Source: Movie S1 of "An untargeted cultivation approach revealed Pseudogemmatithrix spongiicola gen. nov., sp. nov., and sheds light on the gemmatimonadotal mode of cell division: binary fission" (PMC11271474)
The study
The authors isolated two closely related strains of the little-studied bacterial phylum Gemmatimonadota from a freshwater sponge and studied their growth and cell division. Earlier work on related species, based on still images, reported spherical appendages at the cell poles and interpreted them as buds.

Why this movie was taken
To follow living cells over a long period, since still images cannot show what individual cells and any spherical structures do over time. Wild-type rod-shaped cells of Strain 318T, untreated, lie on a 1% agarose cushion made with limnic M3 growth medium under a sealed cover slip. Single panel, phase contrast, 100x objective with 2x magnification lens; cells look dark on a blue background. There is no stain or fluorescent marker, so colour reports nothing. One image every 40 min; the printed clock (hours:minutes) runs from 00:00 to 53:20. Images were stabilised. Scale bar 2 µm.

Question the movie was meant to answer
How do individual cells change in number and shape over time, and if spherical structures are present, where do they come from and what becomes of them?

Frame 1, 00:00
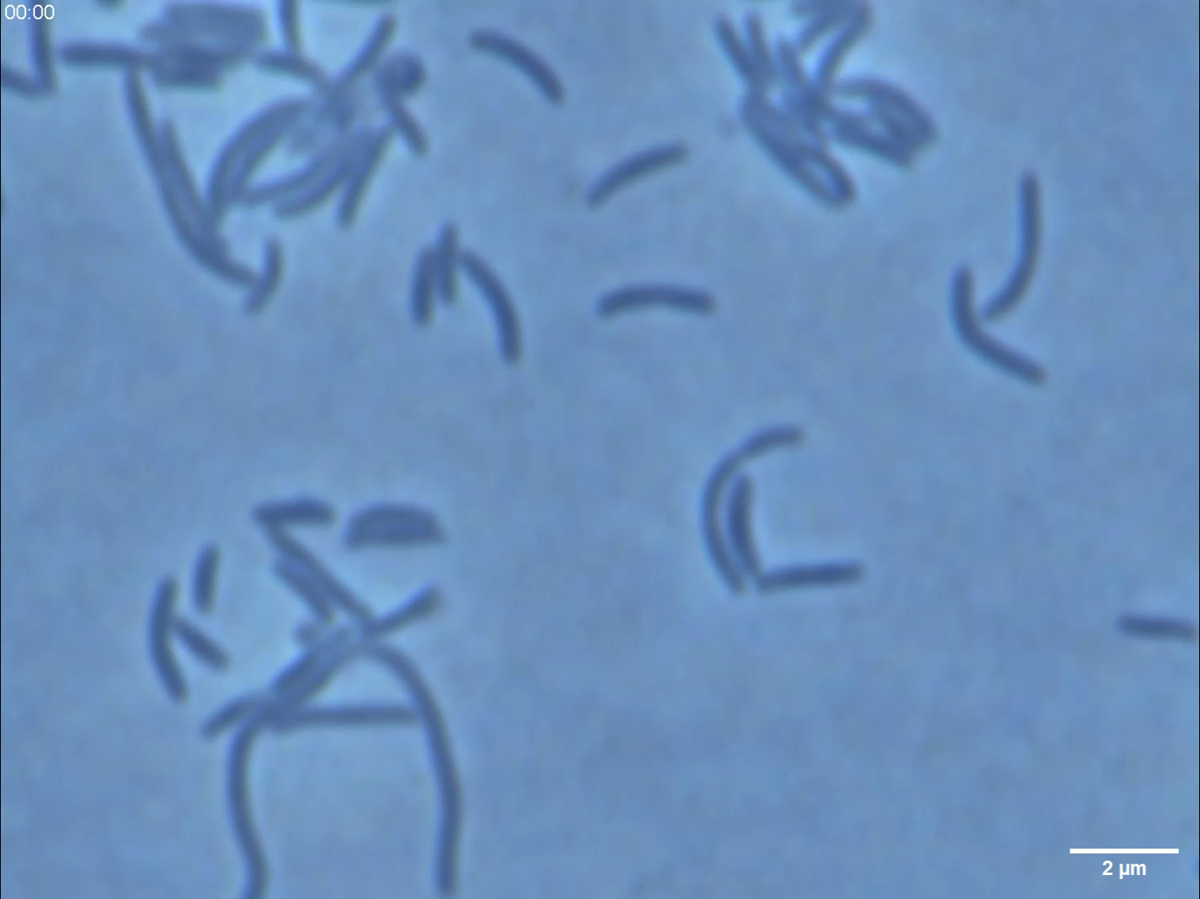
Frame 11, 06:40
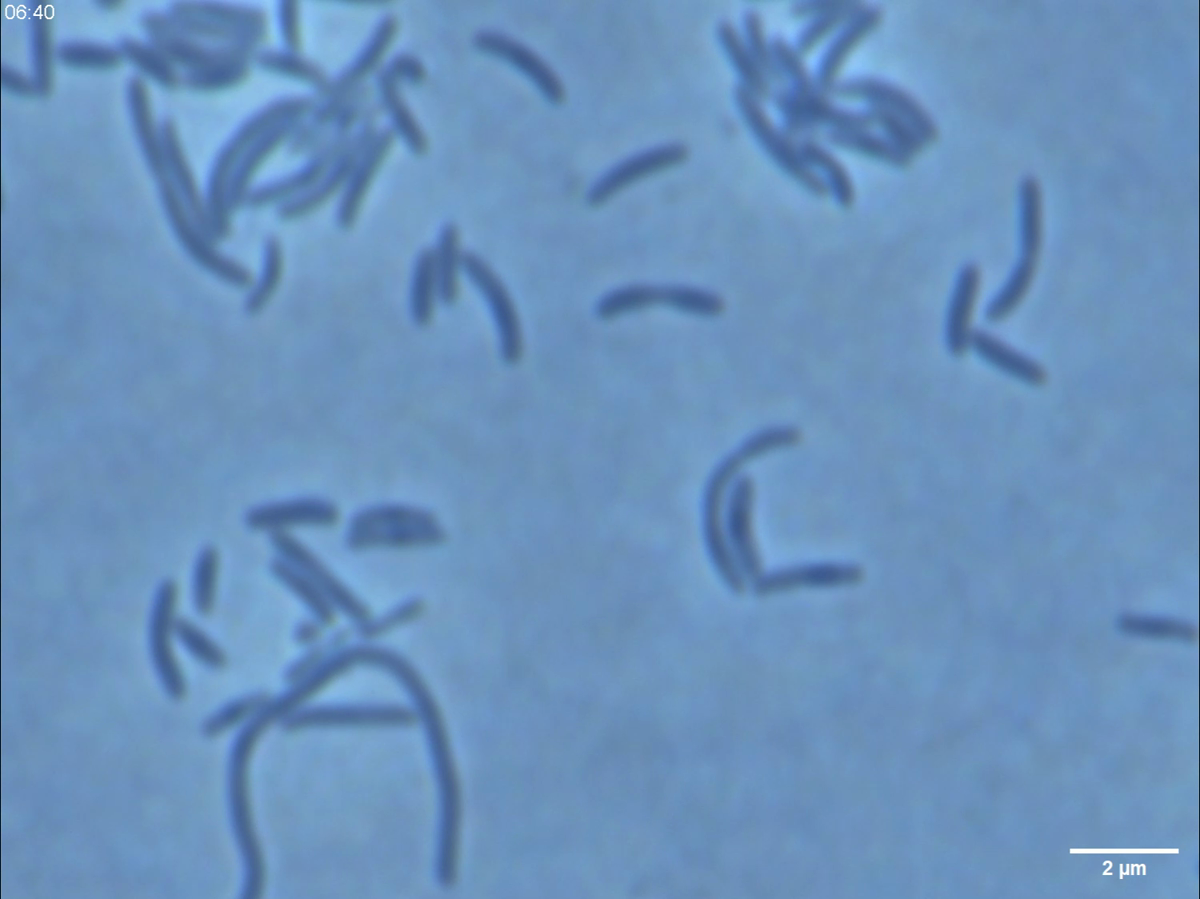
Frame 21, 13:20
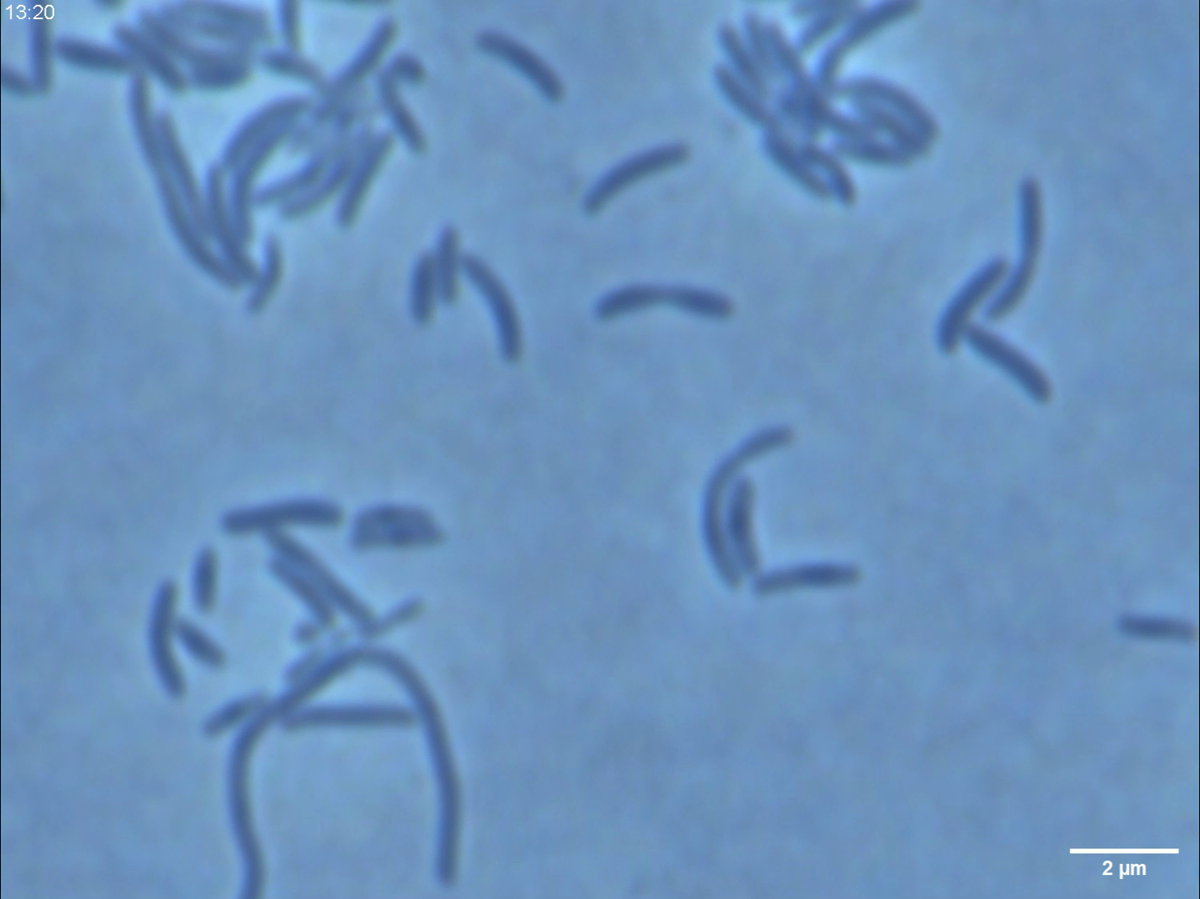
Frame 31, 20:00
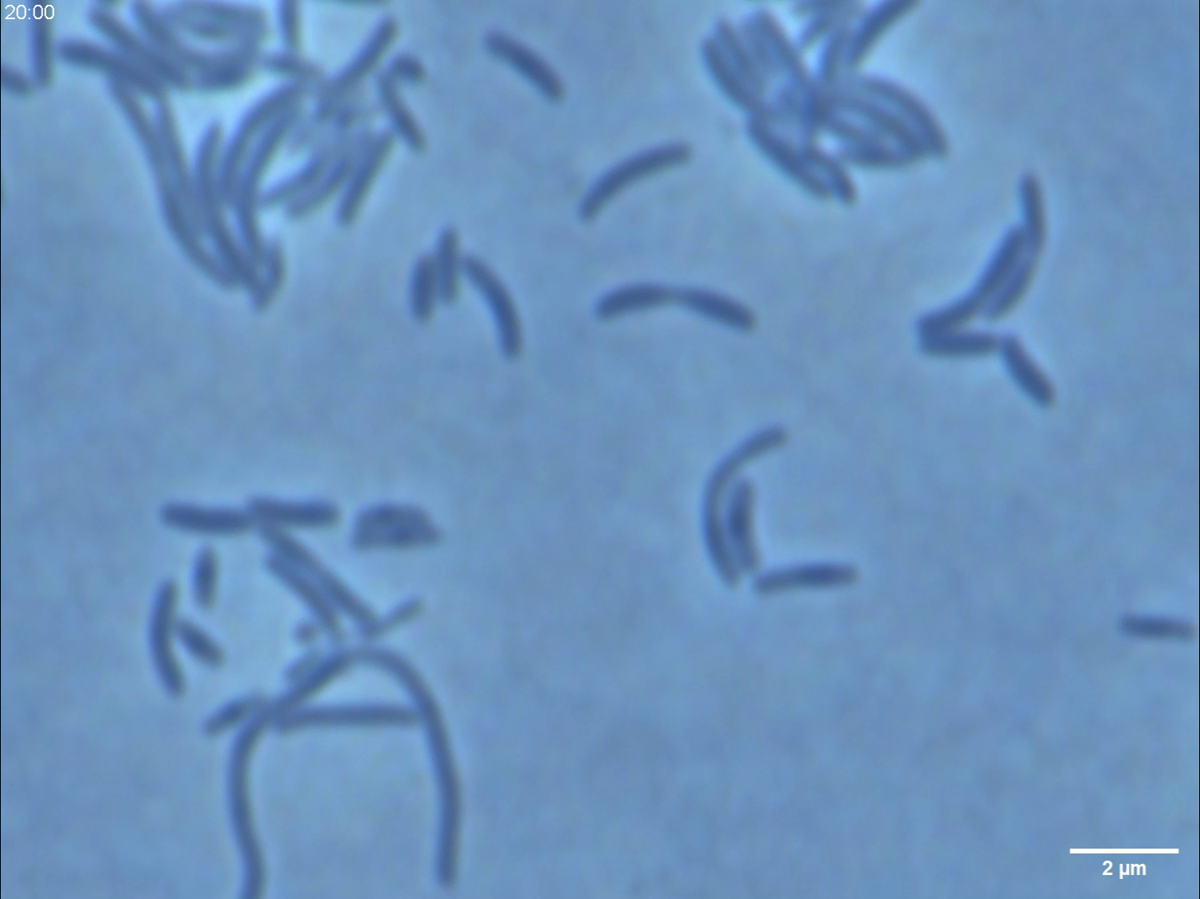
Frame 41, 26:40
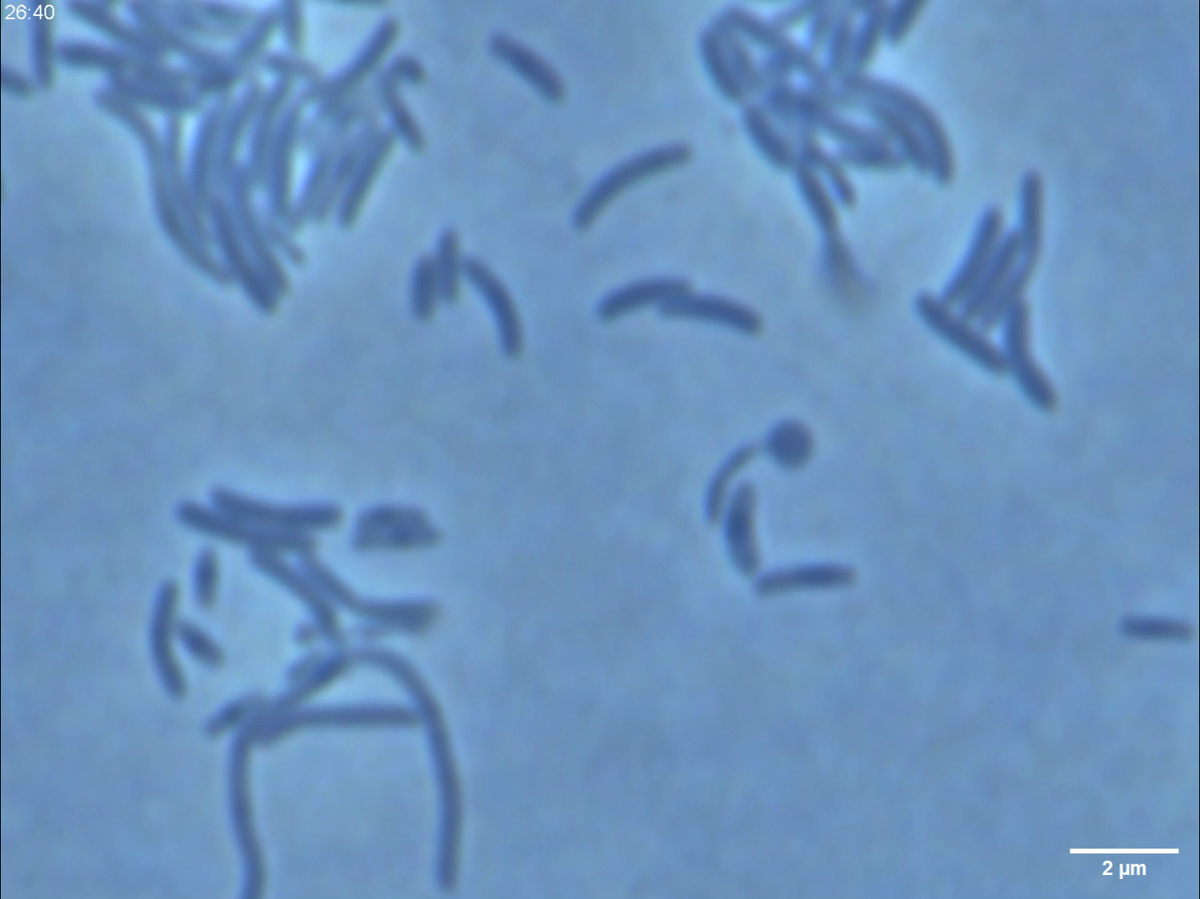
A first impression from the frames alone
Doomed rods may shorten slowly for many hours before they round up. Seen, by eye: the free tip of the long curved rod appears to draw back by a few tenths of a micrometre between 00:00 and 26:00, at the same pole that becomes a sphere at 26:40, while nearby immobile cells hold position. This rod is also paler than its neighbours throughout. The lone upper rod may shorten slightly before 46:00. Inference: the abrupt rounding could be the end of a slow loss of turgor, volume or wall integrity, so failure might be predictable a day ahead. The notes treat these cells as unchanged.

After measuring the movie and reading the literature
Many resting rods shorten, whether or not they round
In two movies, 14 of 17 measured rods that did not grow became 5-16% shorter over about 26 hours, including all 7 measured in the first movie that later ballooned into spheres but also 5 of 8 that stayed rods, so shortening alone does not foretell rounding.

First, what this movie cannot settle: why the cells shorten, because nothing reports wall, membrane or viability; and whether rods that have not rounded by 53-56 h do so later. Cells were also picked by hand, so the counts describe only measured cells.

The first reader saw a long curved rod draw in its tip during the day before that tip ballooned. That is real. The rod falls from 3.99 to 3.55 µm (-11%, frame noise 0.3%) whichever edge threshold is used, and the tip that balloons retreats 0.30 µm. The lone upper rod shortens by 19%, plain to the eye and confirmed by segmentation. Drift cannot do this, since the two ends of one rod approach each other while a neighbour grows 28%.

The shortening is not special to cells that round. Seven of seven measured rods of this movie that later balloon shorten by 8-16% in about 26 h, but so do 5 of 8 rods, over both movies, that are not seen to round (5-15%). One in the second movie ends 18% shorter, visibly fatter and still a rod. Two of those five, the edge rod and the upper curved rod, are less secure measurements. Three other rods change by 2% or less, so not every resting cell contracts.

Rounders do shorten more (median 11.3 against 6.0%, p=0.02), but only when both movies are pooled; within this movie p=0.14. How much a rod shortens does not track when it rounds (rho -0.07, seven cells). The time course is mixed: two level off long before rounding, one slows, one continues, one is steady as far as it could be followed, and two speed up, one just before rounding. Only the upper rod clearly lengthens again, by 7%, before it rounds. Paleness is no guide. Nor is there one kind of contraction: the upper rod keeps most of its area, whereas a rod in the second movie loses about 15% of area and darkness.

So the observation stands and the forecast does not, at least on these cells. The likeliest reading is a slow contraction of rods that fail to resume growth, with ballooning as a later, sudden event in the same class. Its cause is inferred.

The source paper shows these fields in Fig 7A and B but does not report or plot the shortening. The nearest opened work is rod-to-sphere conversion in Vibrio cholerae under wall inhibitors. Starvation shrinkage is known to me only from a cited title that I could not open. What remains new is a modest measurement in this species, and a link to spheres that needs the full 120 h recordings.

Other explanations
1. Decline specific to doomed cells. For: 7 of 7 rounders shorten; pooled p=0.02; B and G speed up before rounding. Against: T4 (-18% at end), R, P, T1 and T3 stay rods; movie 1 p=0.14; no relation to timing. About 0.15-0.2; censoring leaves it open.
2. Tilt or lift from the focal plane. For: only projected length is seen; D straightens. Against: rods in two fields do it together, and T4 thickens visibly. No z-stack, so untested per cell. About 0.15 overall.
3. Drift, scale or focus. For: common change in frames 1-6. Against: tips of one rod move towards each other; J and T8 grow; T2, T5 and Q stay within 2% by f40. About 0.03 for the trend.
4. Osmotic response to the pad. For: begins early, levels off in several cells. Against: takes 20-30 h, and T2, T5 and Q hardly respond. About 0.15 as cause.
5. Loss of volume or material. For: T1 loses 15% of area and 16% of summed darkness, f8-f85. Against as a general rule: D loses 22-23% of its major axis but 10% of area; R loses 13% of length but 6% of area and 3% of darkness. Mixed; cells differ.

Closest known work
Nearest opened: PMC4401780 (passages), V. cholerae rods become spheres under wall-synthesis inhibitors, blebbing mostly at midcell (about 3% nearer poles), the rest of the rod being drawn in. Same rod-to-sphere sequence; differs in being drug-induced, with no day-long shortening beforehand in the passages read.
PMC13639054 (opened at passages): starved E. coli stop elongating and mean size falls by reductive division. Differs: our rods shorten without dividing.
PMC11773413 (opened at passages): stalled growth under starvation; cites Shi et al. 2021, 'Starvation induces shrinkage of the bacterial cytoplasm' (PMC8214708), which could not be opened. By title alone it is the nearest in kind; whether the cell outline shortens there was not checked.
Abstract only: PMC8689514 (yeast shrink on death), PMC8858994 (non-growing E. coli after starvation), PMC4834629 (explosive lysis).
PMC11271474: source, opened; not reported.
Left as new: measured shortening of undivided resting rods in this species, before and without sphere formation.

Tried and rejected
The first tracker jumped between touching cells; touching cells were remeasured with a valley stop. E stayed unusable; T6 jumps after about f45; B, C and T7 read-outs near their conversion are unreliable as neighbours or breakage disturb them. Registration failed once, was rerun, and is weak evidence. Paleness as marker and shortening as a clock were rejected. My earlier wording that contraction usually reaches a plateau, and that C lengthens again, was withdrawn: F, G, H and B do not show a plateau, and C's rise is near noise. The right-edge rod is a poor drift control since it shortens itself.

